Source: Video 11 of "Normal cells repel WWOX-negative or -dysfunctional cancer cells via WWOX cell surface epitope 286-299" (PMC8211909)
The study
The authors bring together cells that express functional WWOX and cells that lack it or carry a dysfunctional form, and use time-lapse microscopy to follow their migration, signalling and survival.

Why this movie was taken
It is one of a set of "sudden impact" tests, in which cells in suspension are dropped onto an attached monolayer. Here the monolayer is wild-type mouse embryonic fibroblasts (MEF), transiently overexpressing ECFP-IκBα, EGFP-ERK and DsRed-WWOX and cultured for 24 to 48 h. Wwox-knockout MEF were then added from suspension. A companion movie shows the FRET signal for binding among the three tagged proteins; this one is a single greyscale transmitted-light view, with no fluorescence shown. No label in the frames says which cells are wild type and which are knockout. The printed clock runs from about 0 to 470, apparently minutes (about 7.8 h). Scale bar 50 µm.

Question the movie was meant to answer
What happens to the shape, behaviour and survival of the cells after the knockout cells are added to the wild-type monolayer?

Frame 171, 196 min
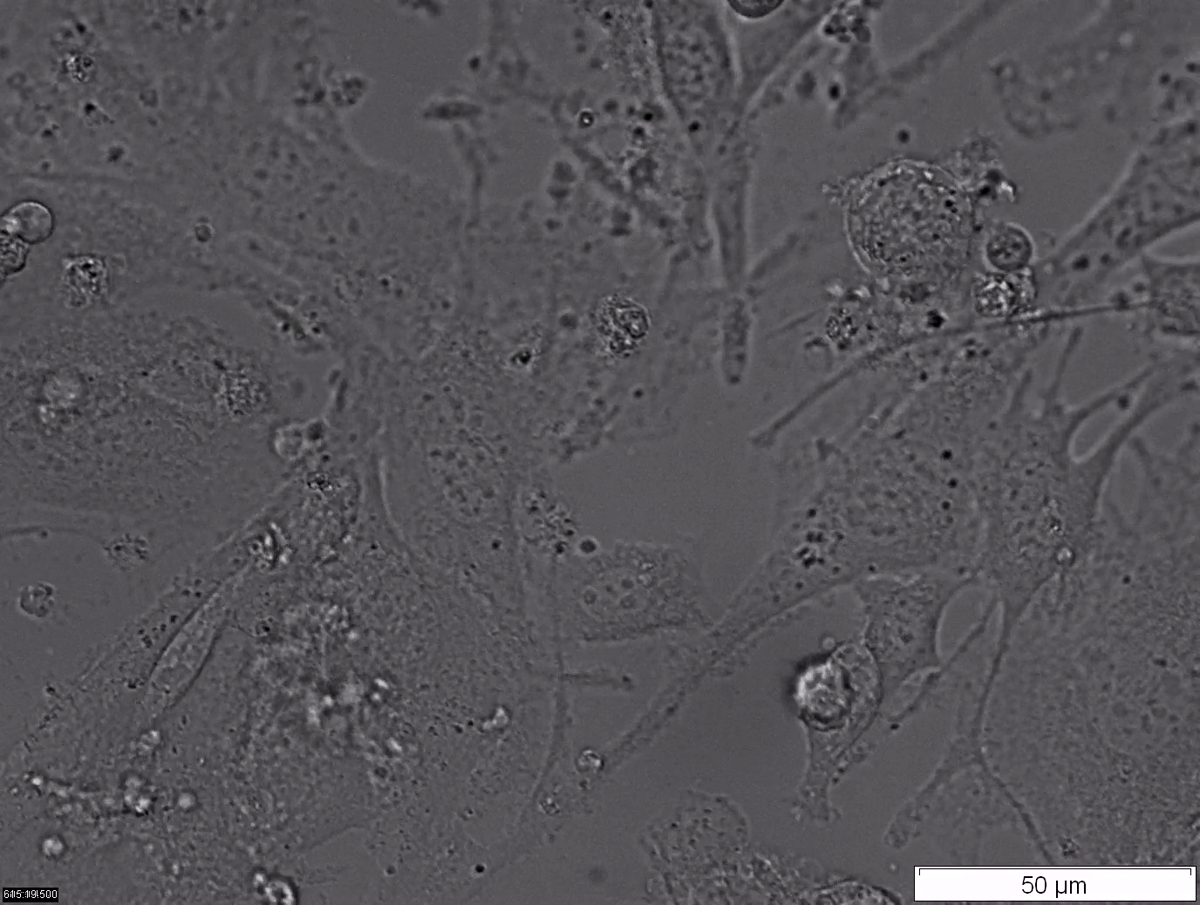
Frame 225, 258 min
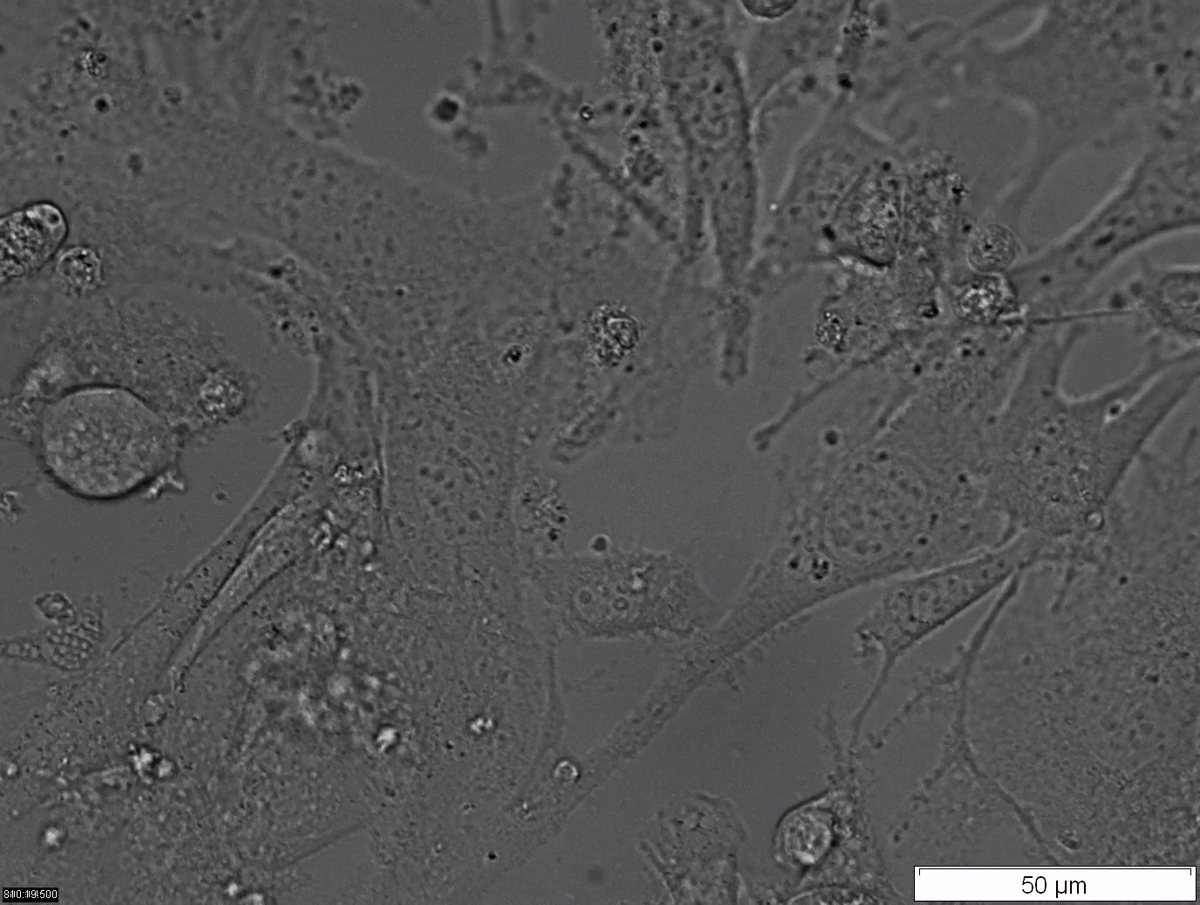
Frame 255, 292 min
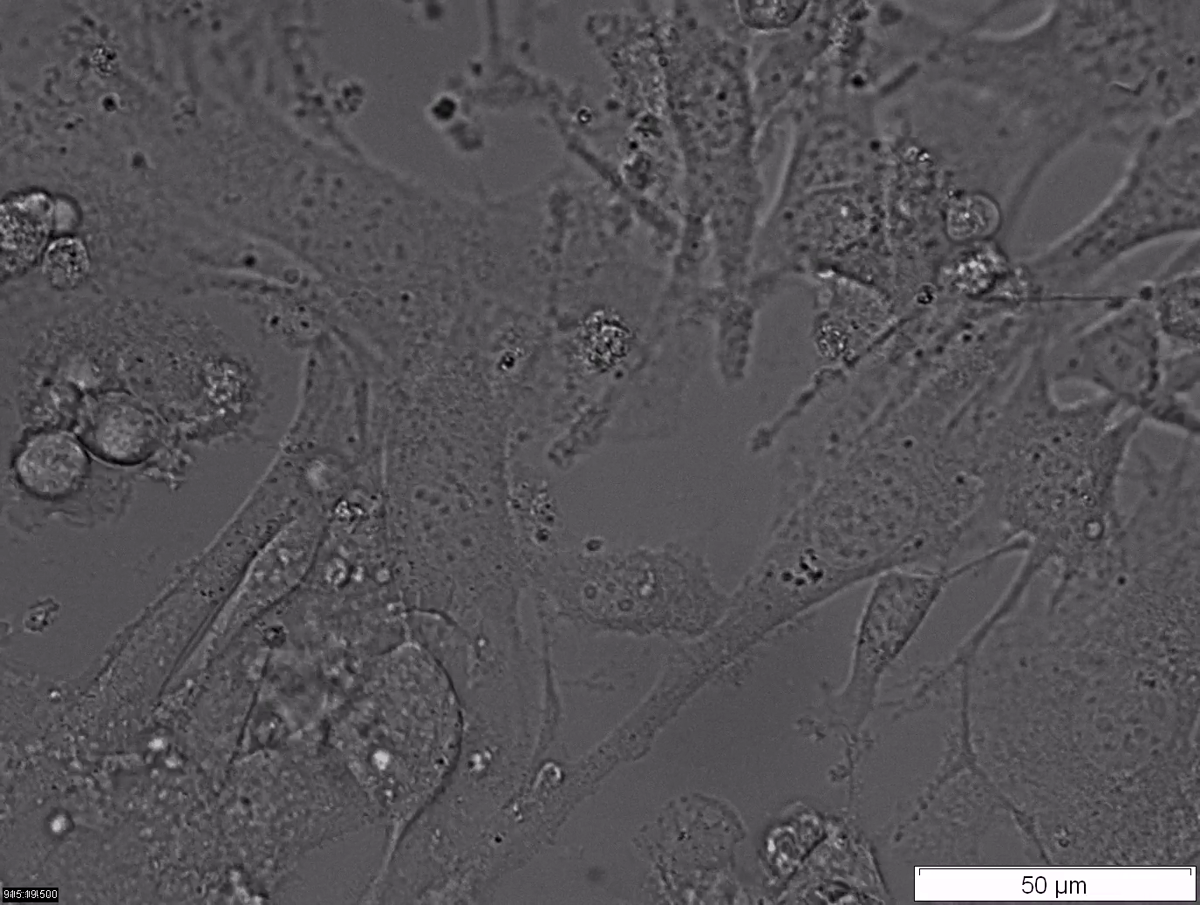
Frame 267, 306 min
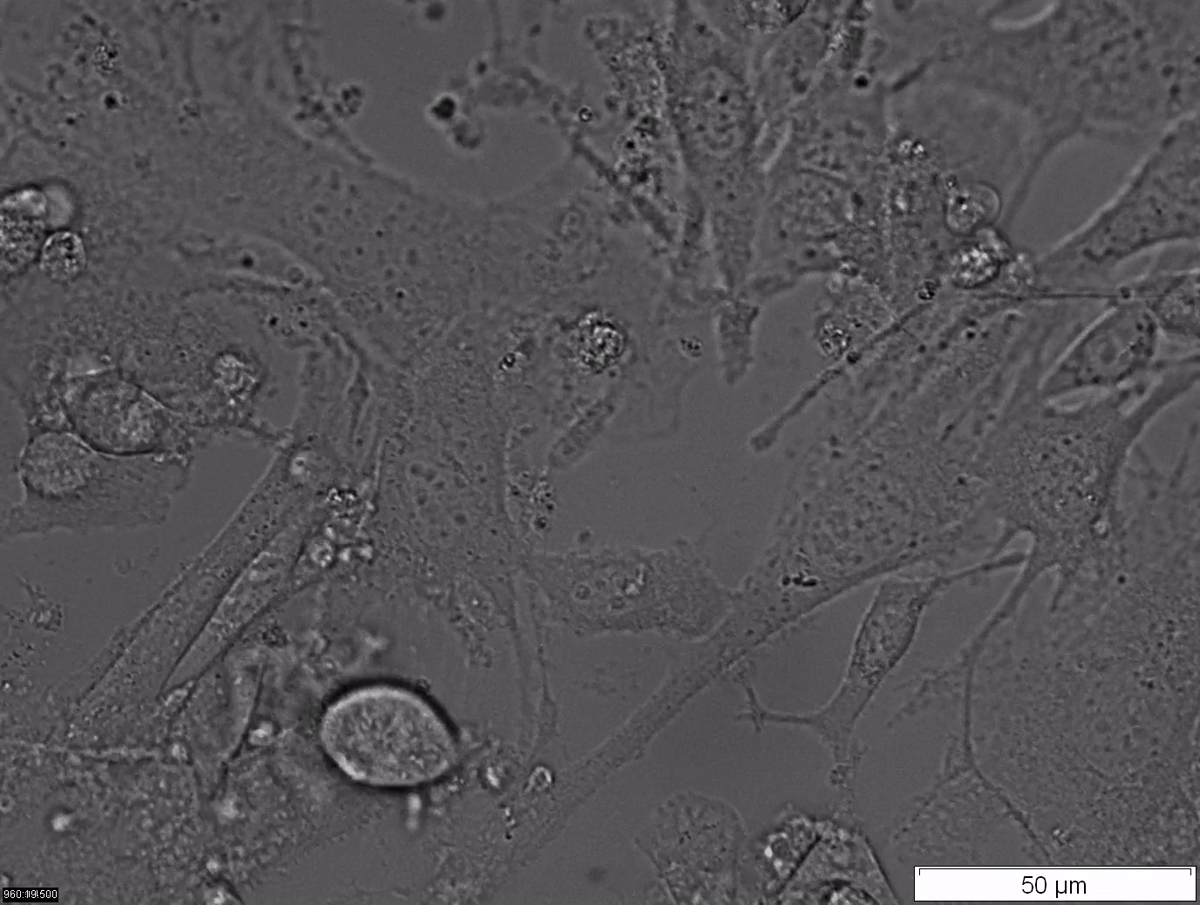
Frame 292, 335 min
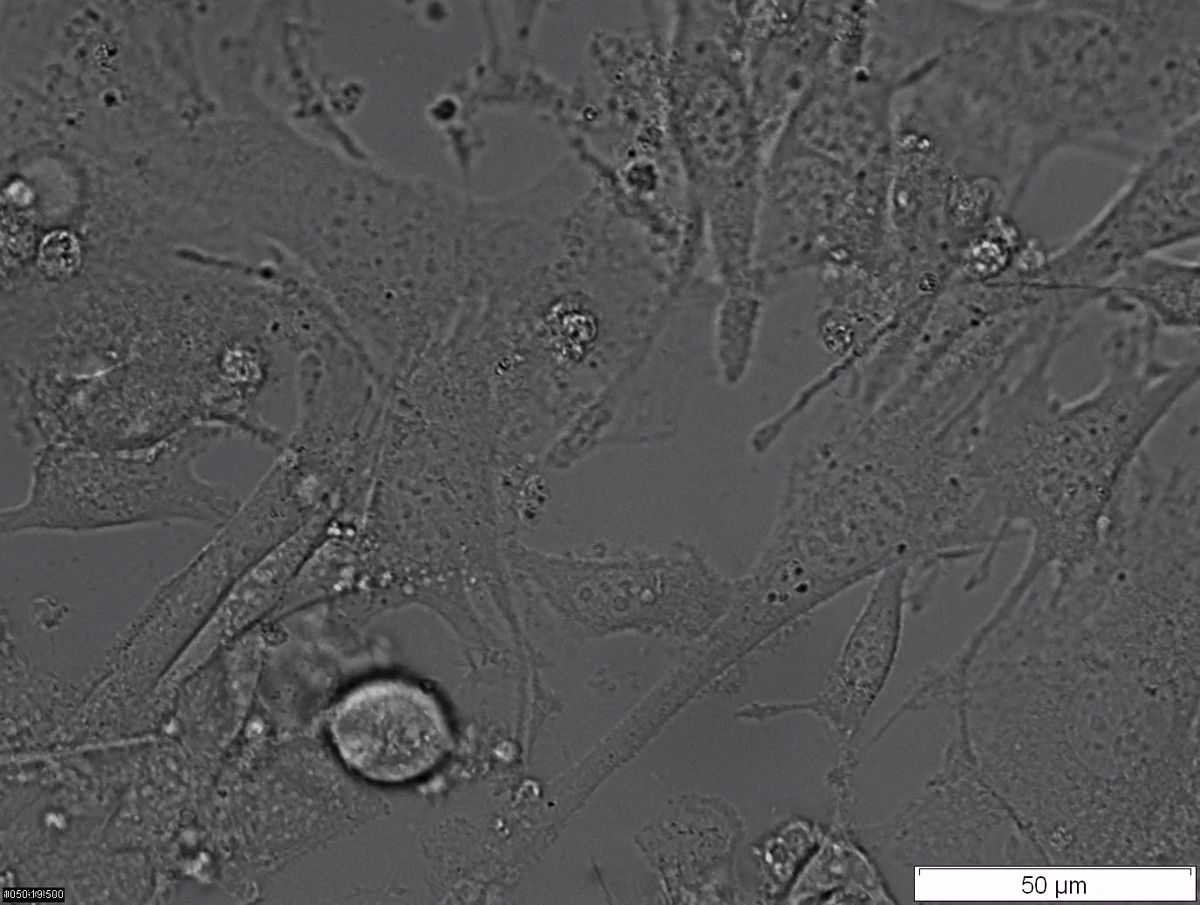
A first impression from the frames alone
Two adjacent, very large fibroblasts each round up, break into several unequal bodies, then re-spread. Seen: each cell rounds abruptly (about 22 and 28 µm across, against about 15 µm for the first left-sheet division), stays round for about 2 h on the printed clock, breaks into unequal rounded bodies, and the bodies then gain straight edges and corners. Known: apoptotic bodies do not normally re-adhere and spread, while large, probably polyploid cells with extra centrosomes can divide multipolarly. Inference: this is an irregular or multipolar mitosis that first looks like death. The same unusual sequence in two neighbours could reflect shared lineage or local transfection stress. It matters because a viewer scoring rounding and fragmentation as apoptosis would misread the test. The companion FRET signal is reported only for the first cell, so a link to overexpression is only a possibility.

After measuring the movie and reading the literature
Two large fibroblasts split three ways and re-spread
Two very large mouse fibroblasts round up and seem to shatter like dying cells, but each gives at least three unequal bodies, at least two of which flatten again, which fits an irregular multi-way division better than death, although no DNA or spindle was seen.

No DNA, spindle or caspase marker was recorded and no control movie tests the cause, so what follows about mitosis is inference.

Of six rounding events followed in this field, two, both in the upper right, gave three or more bodies. Three appeared to divide in two and one did not visibly separate. The clock runs to 1470 min, not 470, in 15-minute steps.

The first large cell contracts at 510 min into a 23 µm ball and cleaves at 630 min into bodies of about 17, 14 and 11 µm. At least two flatten and keep a straight shared border to the end; the fate of the third is not resolved. The second rounds at 1155 min and cleaves at 1275 min into three bodies, probably four, and three take on edges and corners. It is cut by the frame edge, so its stated 28 µm is unverified.

Did the bodies all come from one parent? The companion FRET film gives a mixed answer for cell 1. Just after the split, at 660-690 min, only the largest lobe stands out; the two smaller ones are no brighter than the rest of the labelled sheet. At 720-750 min all three are among its brightest 1%, and the lower one later fades. This supports common origin but does not prove it. Cell 2 is too faint for the test; its case rests on one smooth mass visibly splitting.

Multipolar mitosis is my best reading, about 75% for cell 2 and 60% for cell 1. Cell-sized bodies that flatten and persist make apoptosis unlikely. Incomplete cleavage or a two-way division with a large bleb is the main rival, especially for cell 1. A cell of nearly equal size divided in two after 75 min, so size alone is not the explanation.

No other movie repeats it. The knockout film ends as one giant cell rounds, and the migration movies were only sampled.

The paper says these wild-type cells did not die by apoptosis, and does not describe multi-way division in the text read or in Fig. 2 and Supplementary Fig. 6, both of which I opened. The nearest paper opened already shows tripolar division of tetraploid mouse embryonic fibroblasts. What remains is two undescribed, unlabelled examples, useful as a warning against scoring rounding and fragmentation as death. Nothing here links them to WWOX.

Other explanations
1) Apoptosis, about 5%. For: bubbling and fragmentation. Against: bodies of 9-17 µm flatten and persist. 2) Two-way division plus large blebs or a cytoplast, or incomplete cleavage with re-fusion: about 25% for cell 1, 13% for cell 2. For: one clear border remains in cell 1 and its lower lobe loses its signal. Against: third bodies are cell-sized; cell 2's becomes polygonal. 3) Uncovered neighbours: about 10% for cell 1, because the early FRET reading fails and only the 720-750 min reading argues against it; about 7% for cell 2, a single smooth mass before splitting. Fusion or joint rounding of two cells is not excluded within the remainder and could itself produce polyploidy. Cause (transfection stress, long-cultured MEF, knockout contact) cannot be separated with n=2 and no control.

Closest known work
Nearest: PMC3208627 (opened, passages): live imaging of tetraploid MEF and 3T3, including a tripolar division of a p53-null MEF; about 15-18% multipolar in control-transfected tetraploid 3T3, 38% in p53-null MEF. Same cell type and event; there tetraploidy was drug-induced and chromatin labelled in part. Left as new: only two unlabelled, undescribed examples in this dataset. PMC3248137 (opened, passages): over 80% multipolar mitoses after cytokinesis block in mouse fibroblasts. PMC10613160 (opened, keyword passages): Wwox-knockout MEF escape senescence with genome instability; no multipolar or polyploid hit in the body text, and it concerns knockout cells. PMC6721694 (abstract only): heat-induced multipolar divisions in human cancer cells. PMC5864757 (abstract only): FRET method.

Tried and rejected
Frame differencing first failed on memory, redone in a check. First ellipses missed outlines and were refitted; some remain off-centre, so those diameters are approximate. FRET values for cell 2's outer bodies are contaminated by the colour bar and discarded. My first statement that the FRET signal shows all three lobes came from cell 1 was too strong: the early frames fail the comparison with the rest of the sheet. A sphere-volume comparison was cut off in the output and is not used. A four-cell cluster in Video 1 was already present, not one dividing cell. Nuclei could not be counted.

